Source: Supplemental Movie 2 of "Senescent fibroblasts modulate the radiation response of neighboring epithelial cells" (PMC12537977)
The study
The authors grow human bronchial epithelial cells and fibroblasts separately or together, in flat culture, in transwells and as 3D spheroids, and compare how each cell type responds to X-ray irradiation.

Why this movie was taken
It is part of the description of the 3D co-culture model. 2000 HBEC epithelial cells (HBEC3-KT, unlabelled) and 250 HS-5 fibroblasts were plated together per well; the spheroid method uses ultra-low attachment plates without added matrix. The fibroblasts carry cyan fluorescent protein (CFP), displayed in green; the brightest areas look cyan to white in the frames, and the text does not explain this. Single view: phase contrast overlaid with the CFP signal. Recording began 48 h after plating, once spheroids had been generated, and ran for a further 72 h. The frame interval is not stated (223 frames in the file), and no clock or scale bar is visible in the first and last frames. No irradiation is mentioned for this movie.

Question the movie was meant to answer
How do the spheroid and its labelled fibroblasts change in size, shape and position over these three days, if at all?

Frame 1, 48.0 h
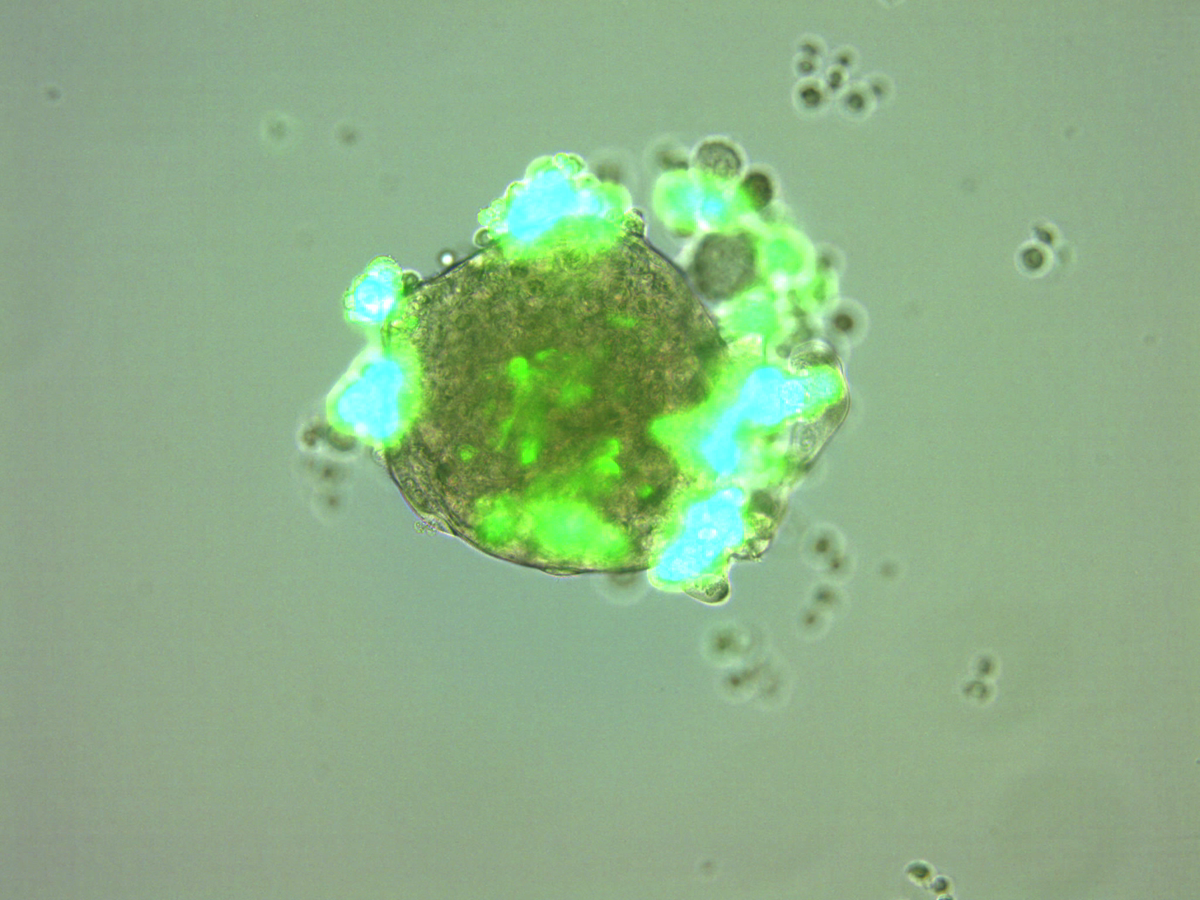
With no matrix or adhesive surface to hold, HBEC3-KT epithelial cells and HS-5 fibroblasts, plated at eight to one, can attach only to each other. In other epithelial spheroids, tension-sensitive cadherin-catenin junctions drive rounding [PMC10511042], and cell types that differ in adhesion or contractility can sort apart. Fibroblasts typically add traction and secreted matrix. The movie asks whether this arrangement is stable or still remodelling over three days.

By 48 h the epithelial cells, inferred from their lack of CFP, have already compacted into a dense, opaque body. Individual cells no longer stand out, and its smooth, taut edge suggests flattened, tightly joined outer cells.

The fibroblasts are unevenly distributed: most CFP sits in several separate clumps bulging from the rim, where rounded cell outlines show they have joined one another with little spreading over the epithelium. Partial sorting is the likeliest route: in a companion spheroid filmed from plating, fibroblasts began as single cells and small groups scattered among the epithelial cells and gathered into rim clumps within about 20 h. Smaller CFP-positive cells, some elongated, overlie the core; in this widefield view they could be inside it or on its surface.

Assembly is incomplete. A loose chain of rounded cells, some CFP-positive, hangs along one flank, and scattered unlabelled cells nearby remain unincorporated, probably some of them dying.

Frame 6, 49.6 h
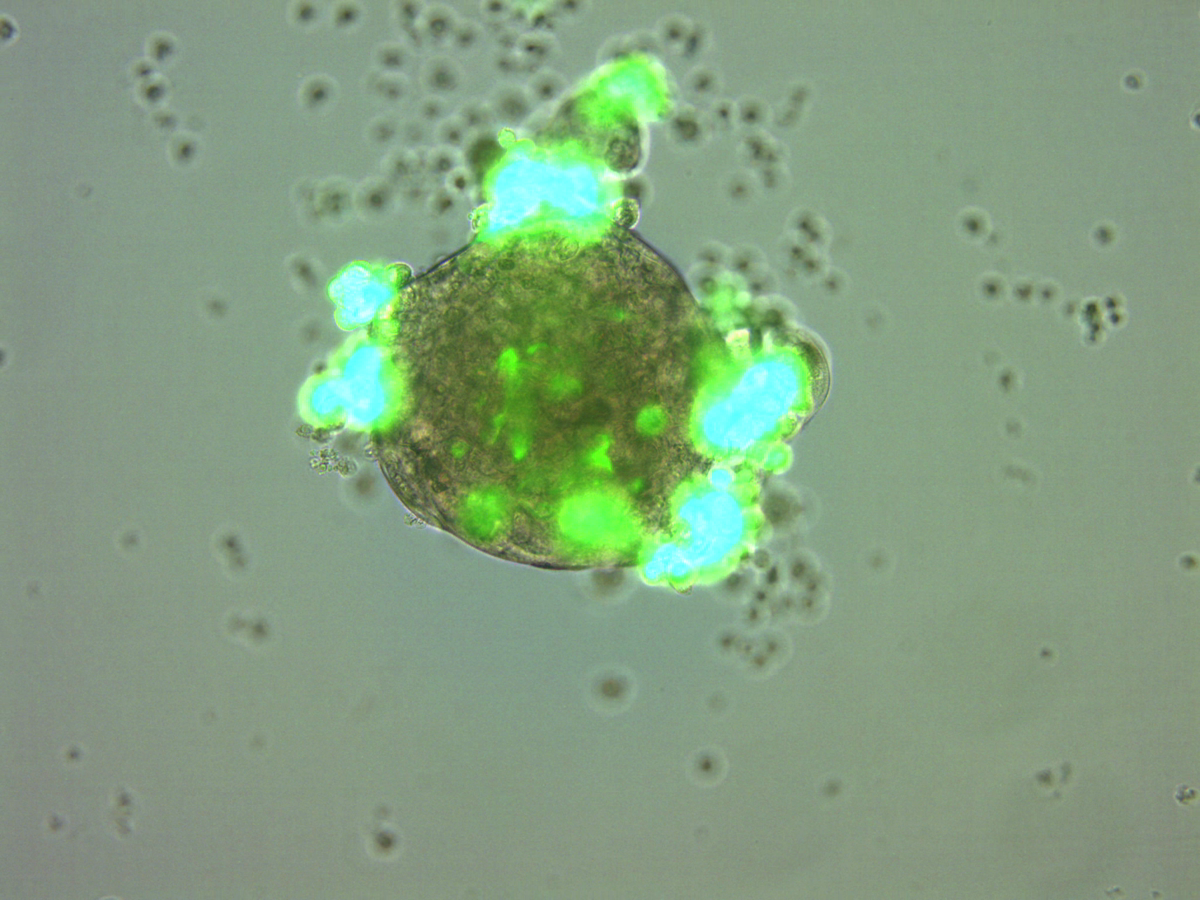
The fibroblasts are pulling together within their own clumps faster than they integrate with the epithelium. The broad clump on the flank has withdrawn its wedge from over the core and rounded into a compact oval, leaving a small CFP-positive body behind, and the patch overlying the adjoining stretch of core edge has resolved into two rounder masses. This suggests fibroblast cohesion and actomyosin contraction, which would reduce contact with the epithelium and supports the sorting idea.

The loose chain first touched the neighbouring clump, then broke by 48.7 h. Most of it now projects outward from that clump as a mixed stalk of unlabelled and CFP-positive cells, a capture by adhesion, perhaps helped by drift; a remnant stays on the flank.

The epithelial core and most of the CFP-positive cells over it barely changed, so remodelling is mainly peripheral. Many more loose cells surround the spheroid; 1.6 h is too short for division to explain this, so settling, drift or shedding is likelier.

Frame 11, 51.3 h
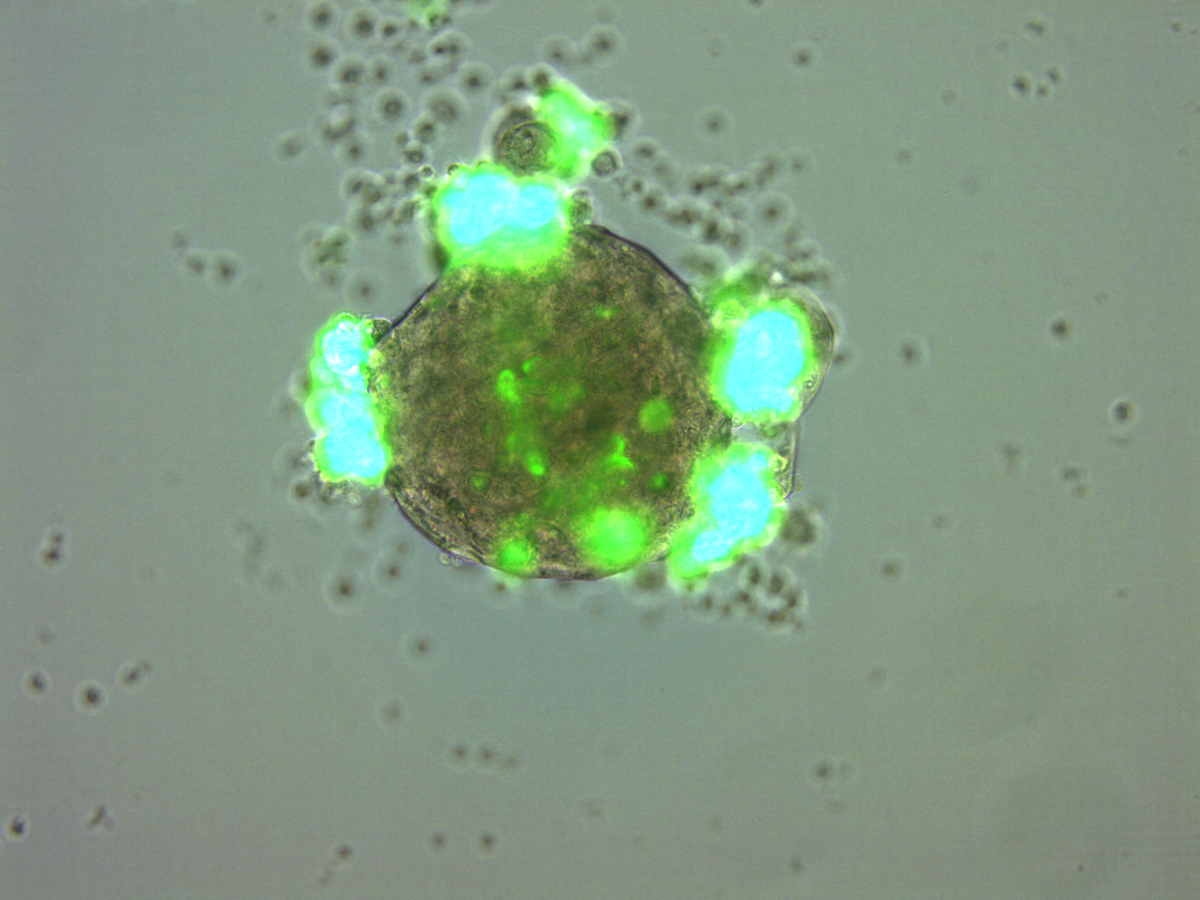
The fibroblasts continue to gather with one another. The two clumps on one flank closed their gap mainly after 50.6 h, bridged by small CFP-positive cells, and by 51.3 h they form one lobed band along the rim. Fibroblast cohesion and contraction probably drive this, as in the earlier rounding. On the opposite flank the two clumps remain separate and sit farther outward, exposing more epithelial edge; a thin, taut, unlabelled boundary now spans them, perhaps an epithelial sheet under tension.

The captured stalk has shortened, and its unlabelled cells have rounded into a compact ball beside the CFP-positive cells, which looks like sorting in miniature.

Rim clumps and CFP-positive cells over the core also shifted together, as if the whole spheroid turned slightly. Those cells are therefore attached to or embedded in the epithelium, not floating over it. The turn could be passive drift or traction. The core itself barely changed.

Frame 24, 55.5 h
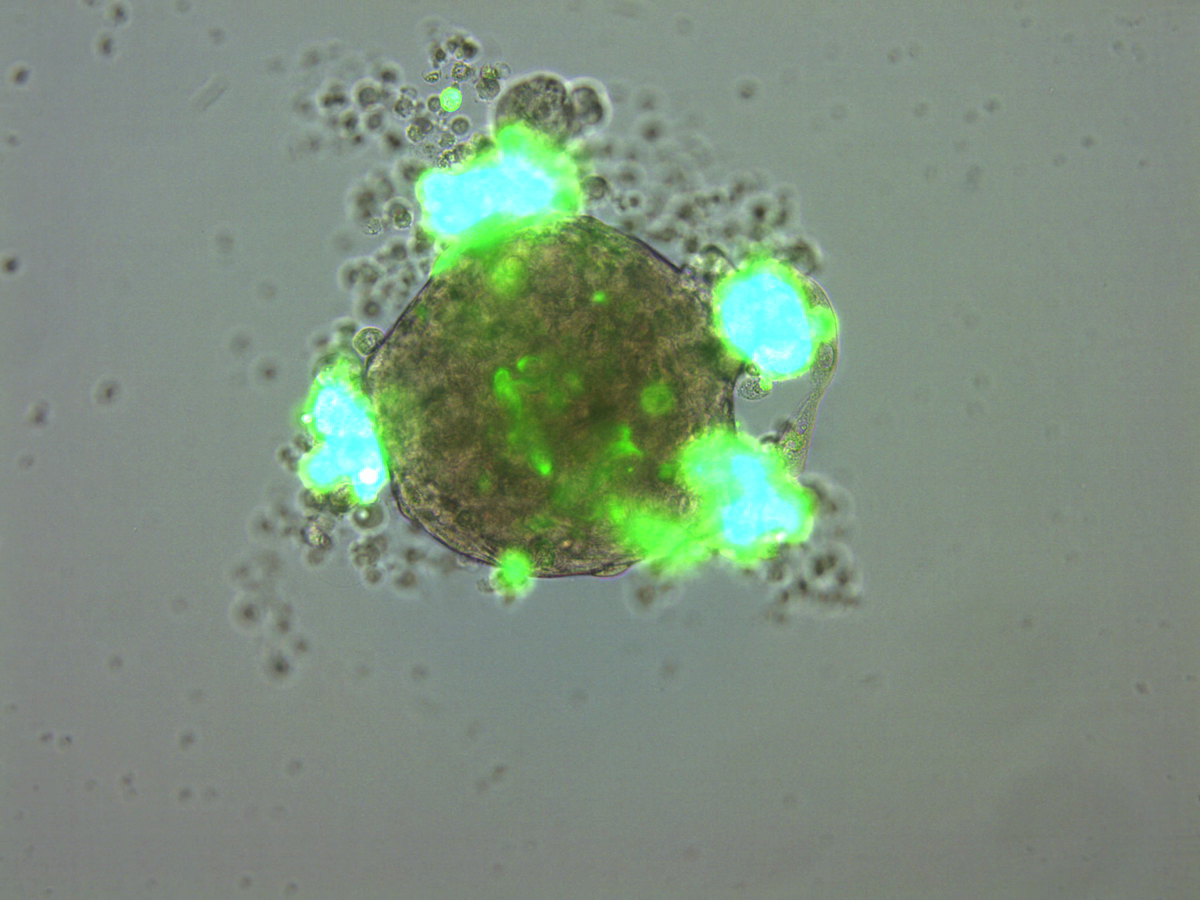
The fibroblasts are now fusing across former gaps, which strengthens the case for partial sorting. On the outlying stalk, CFP-positive cells joined the main clump between 52.6 and 54.2 h, leaving the unlabelled cells as a lobed ball on its outer side. A CFP-positive body over the core stayed put until about 53 h, then moved toward the nearest rim clump and joined it by 55.5 h through a broad streak. Homotypic adhesion plus crawling or contraction could explain this.

Cohesion is not their only behaviour. The stalk-bearing clump spreads a thin edge along the epithelium, and the newly joined clump now overlaps the core, so fibroblasts do adhere to epithelium.

The neighbouring pair instead moved apart. The unlabelled boundary between them has narrowed into a strand over open space, probably stretched epithelium, though its identity is unproven.

The CFP-positive cells deeper over the core kept their spacing while the spheroid turned about six more degrees in the direction it had begun, and most rim clumps went with it. The lower clump of the separating pair lagged, and a small cluster at the core's edge moved outward, so local rearrangement adds to the turn. The core's size barely changed.

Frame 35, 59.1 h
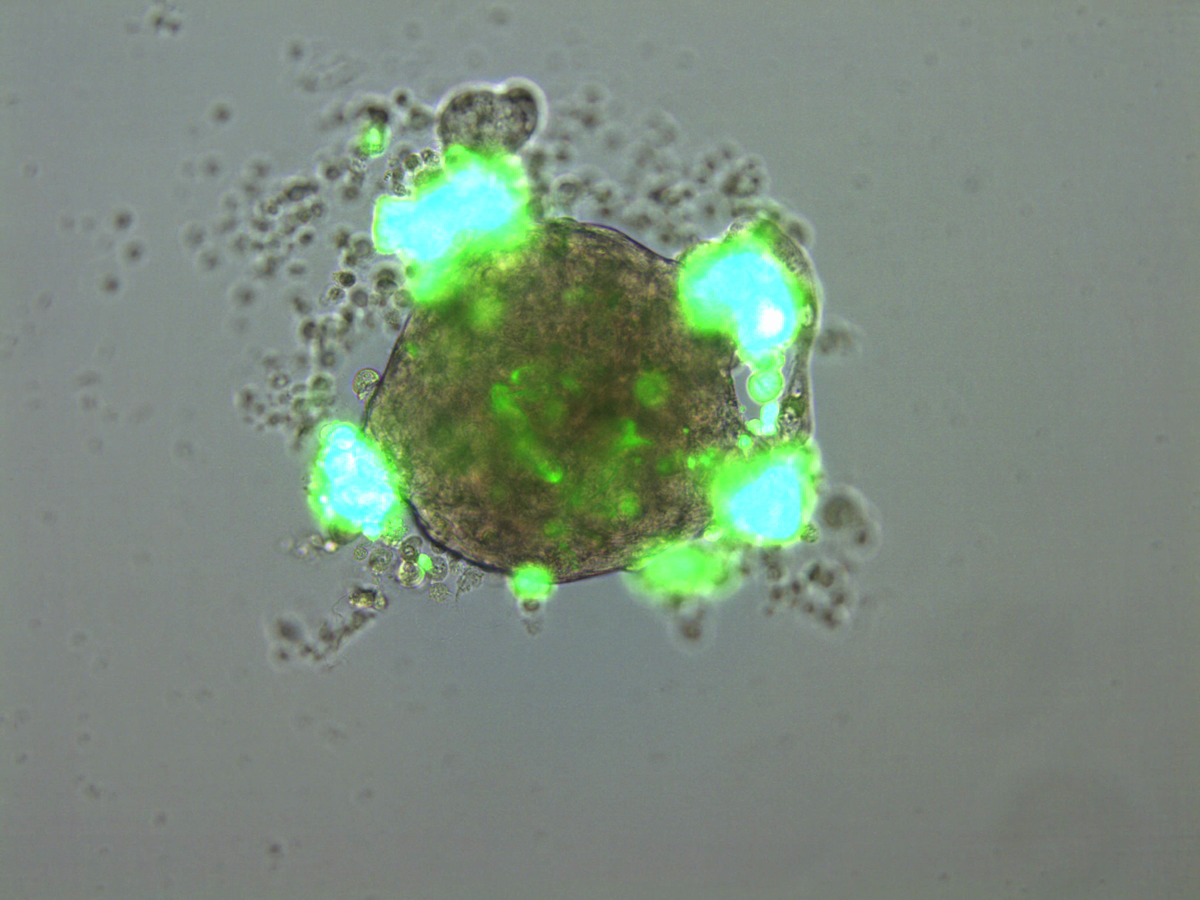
The fibroblasts are exchanging contacts rather than steadily merging. The pair flanking the gap is reconnecting: from about 57.8 h the upper clump draws out a tapering tail, a CFP-positive body appears between the clumps by 58.4 h, and by 59.1 h rounded and elongated CFP-positive cells nearly bridge the space. Crawling along the unlabelled strand, which now shows a granular, spread cell, is a plausible route, with cell-cell adhesion and contraction pulling the chain together.

The fusion described at 55.5 h did not last. The broad streak withdrew from over the core, and by 58.4 h its CFP-positive cells formed a separate rim clump while their former partner rounded up. Contraction beating weak contacts could explain this split.

The opposite flank's bilobed clump also compacted. Late in the interval, rim clumps, the unlabelled ball and CFP-positive cells over the core shifted in the same rotational direction, so the whole spheroid probably turned slightly, by drift or traction. The core's size barely changed.

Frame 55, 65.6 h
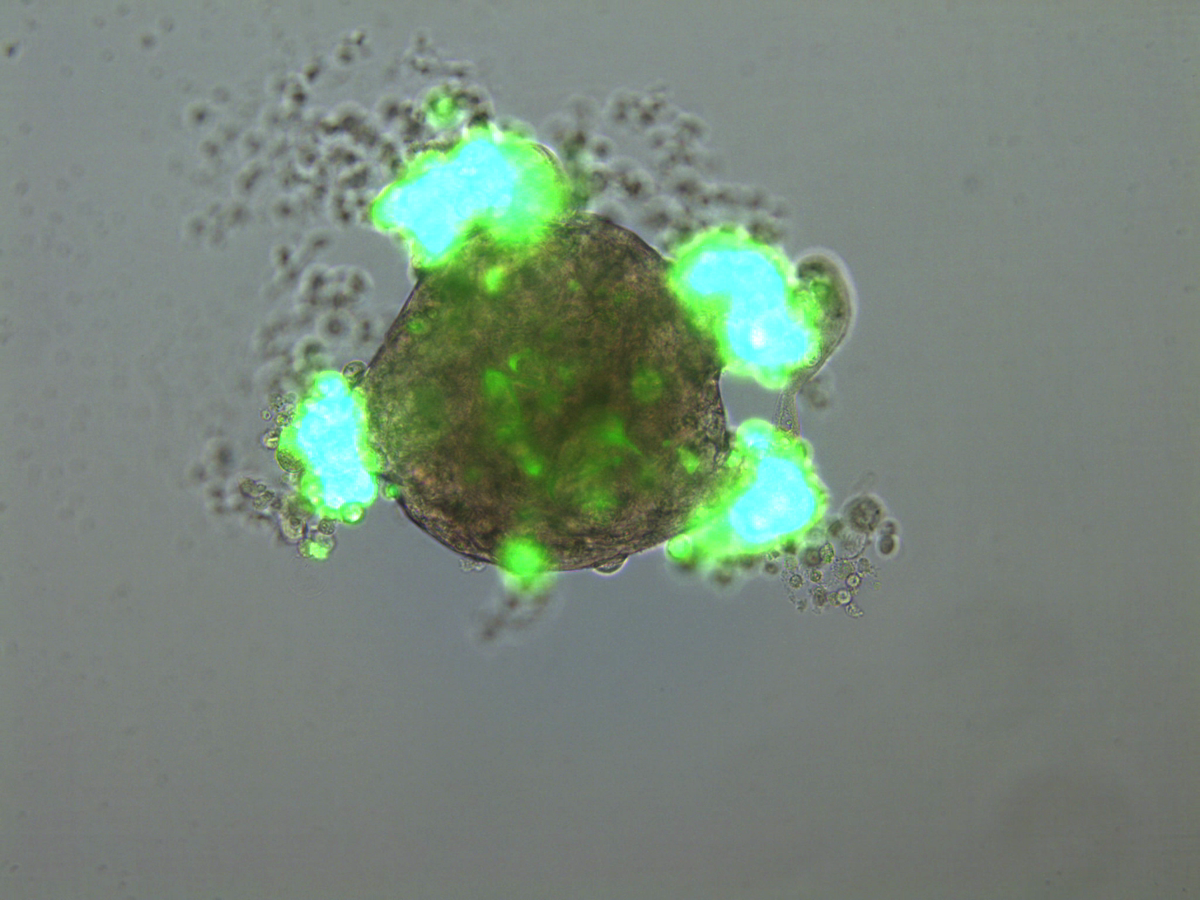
The fibroblast bridge failed and its cells were taken back into the clumps. By 60.1 h the chain had snapped: its upper part withdrew into the upper clump, leaving one rounded CFP-positive cell in the gap, which reached the lower clump and was mostly absorbed by 64.6 h. Cell-cell adhesion and contraction within each clump probably outpulled the thin link.

The lower clump also regained the neighbour that split off earlier, the two merging between 63.3 and 64.6 h with a tail along the epithelium. These contacts are therefore reversible, and fibroblast cohesion keeps restoring them.

Unlabelled cells are reorganising too. Beside the upper clump, their sheet has rounded into a smooth dome tapering into the surviving strand, consistent with contractile epithelium. The unlabelled ball captured by the opposite clump flattened against it, then slid round its flank toward the core; by 65.6 h only a thin crescent shows beyond the CFP. Adhesion between these cells and the core epithelium could draw the ball home, or the clump may have rolled beneath it.

After about 65 h the spheroid turned back by several degrees, opposite to its earlier turn. The CFP-positive cells over the core kept their pattern, and core size barely changed.

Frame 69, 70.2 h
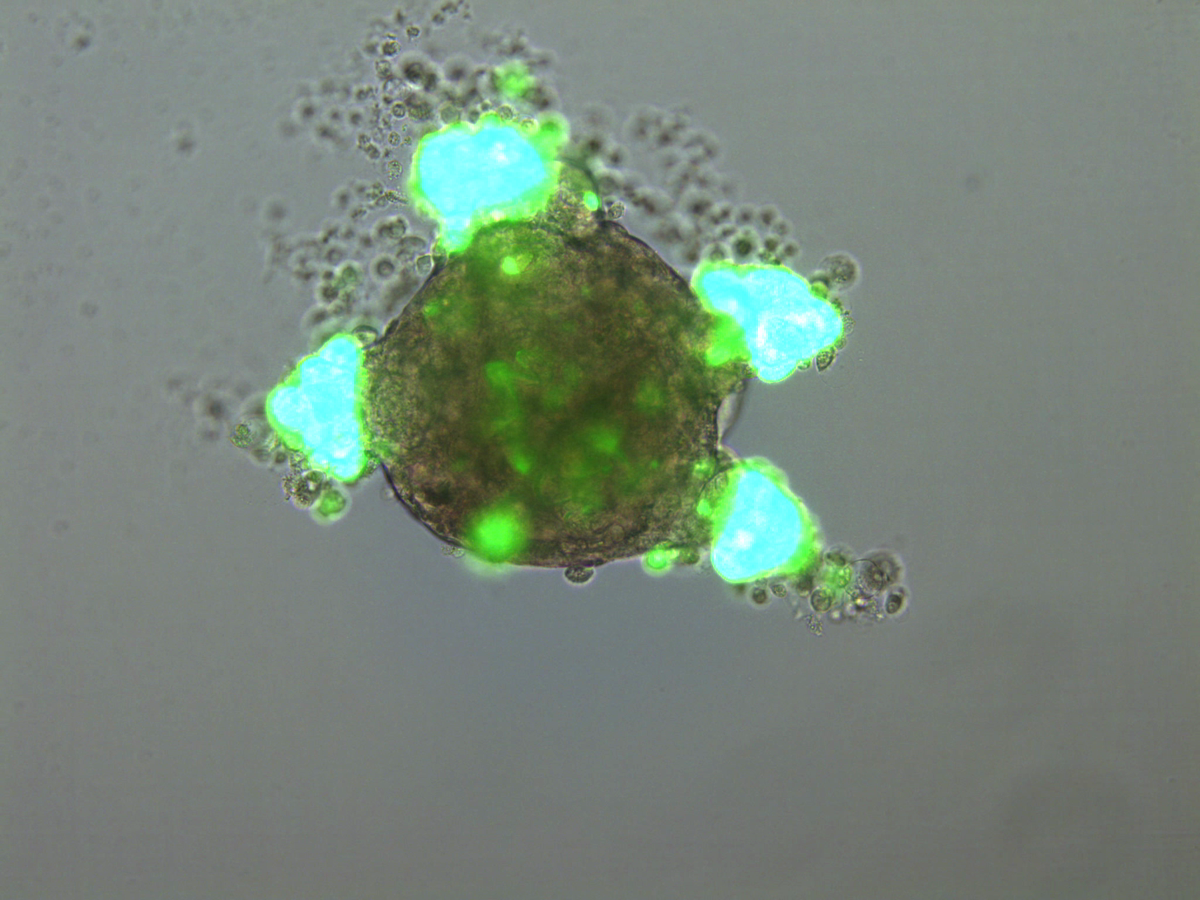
The fibroblast clumps are compacting and pulling back from the epithelium, so they increasingly sit as knobs on narrower bases. The lower clump of the gap pair lost its tail along the epithelium by about 67 h, leaving a small CFP-positive body on the rim. The bilobed clump rounded up and moved outward. Fibroblast cohesion and contraction probably outcompete adhesion to epithelium, continuing the partial sorting. Contact persists, though: granular unlabelled tissue now joins clumps to the core.

Beside the largest clump, that tissue probably has a specific source. The captured unlabelled ball finished sliding round the clump's flank, and from 66.2 h granular cells emerged where its path met the core, forming a small smooth bulge by about 69 h. This looks like stray epithelial cells rejoining the epithelium, although CFP hid part of the passage.

The unlabelled dome by the gap collapsed by about 67 h, and the strand then shifted inward until it lay as a thin crescent against the core. Loss of its outer anchorage and recoil would explain this, which weakens my reading of that dome as stable contractile epithelium.

The spheroid turned about nine degrees, in the direction opposite to the first day's turn, carrying the deeper CFP-positive cells with their spacing intact. A separate CFP-positive body moved from the rim to overlap the core, so not all fibroblasts move outward. Core size barely changed.

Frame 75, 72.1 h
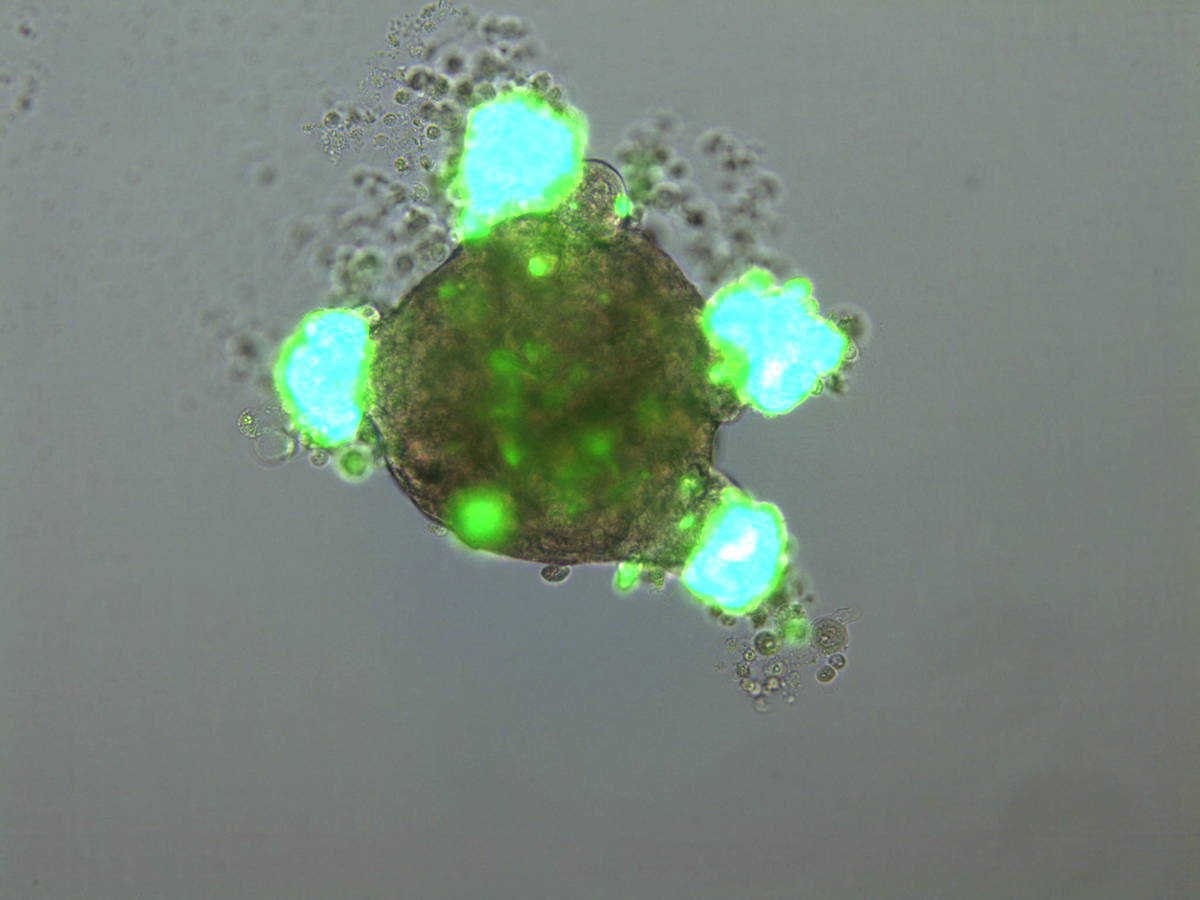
The spheroid is turning as one mechanically joined body. Mostly after 70.8 h, the fibroblast clumps and the CFP-positive cells over the core shifted in the same direction by roughly the same angle, seven to nine degrees, while the deeper cells kept their spacing. This supports firm attachment despite partial sorting. Passive drift or uneven traction could drive the turn.

The fibroblasts are also reshaping locally. The clump opposite the gap went from angular to oval, which fits cohesion and cortical tension, and the upper clump of the gap pair became lobed as rounded cells bulged from its edge. A loose CFP-positive body appears to have been taken up by the clump bearing the former stalk, so fibroblast recruitment probably continues.

The unlabelled tissue that emerged beside that clump has rounded into a smooth dome filled with granular cells. It is probably the captured epithelial ball, now seated on the core and rounding under its own surface tension. Across the gap, the crescent faded by 71.8 h, leaving a taut, concave edge, consistent with the recoiled strand merging back into the epithelium. Core size barely changed.

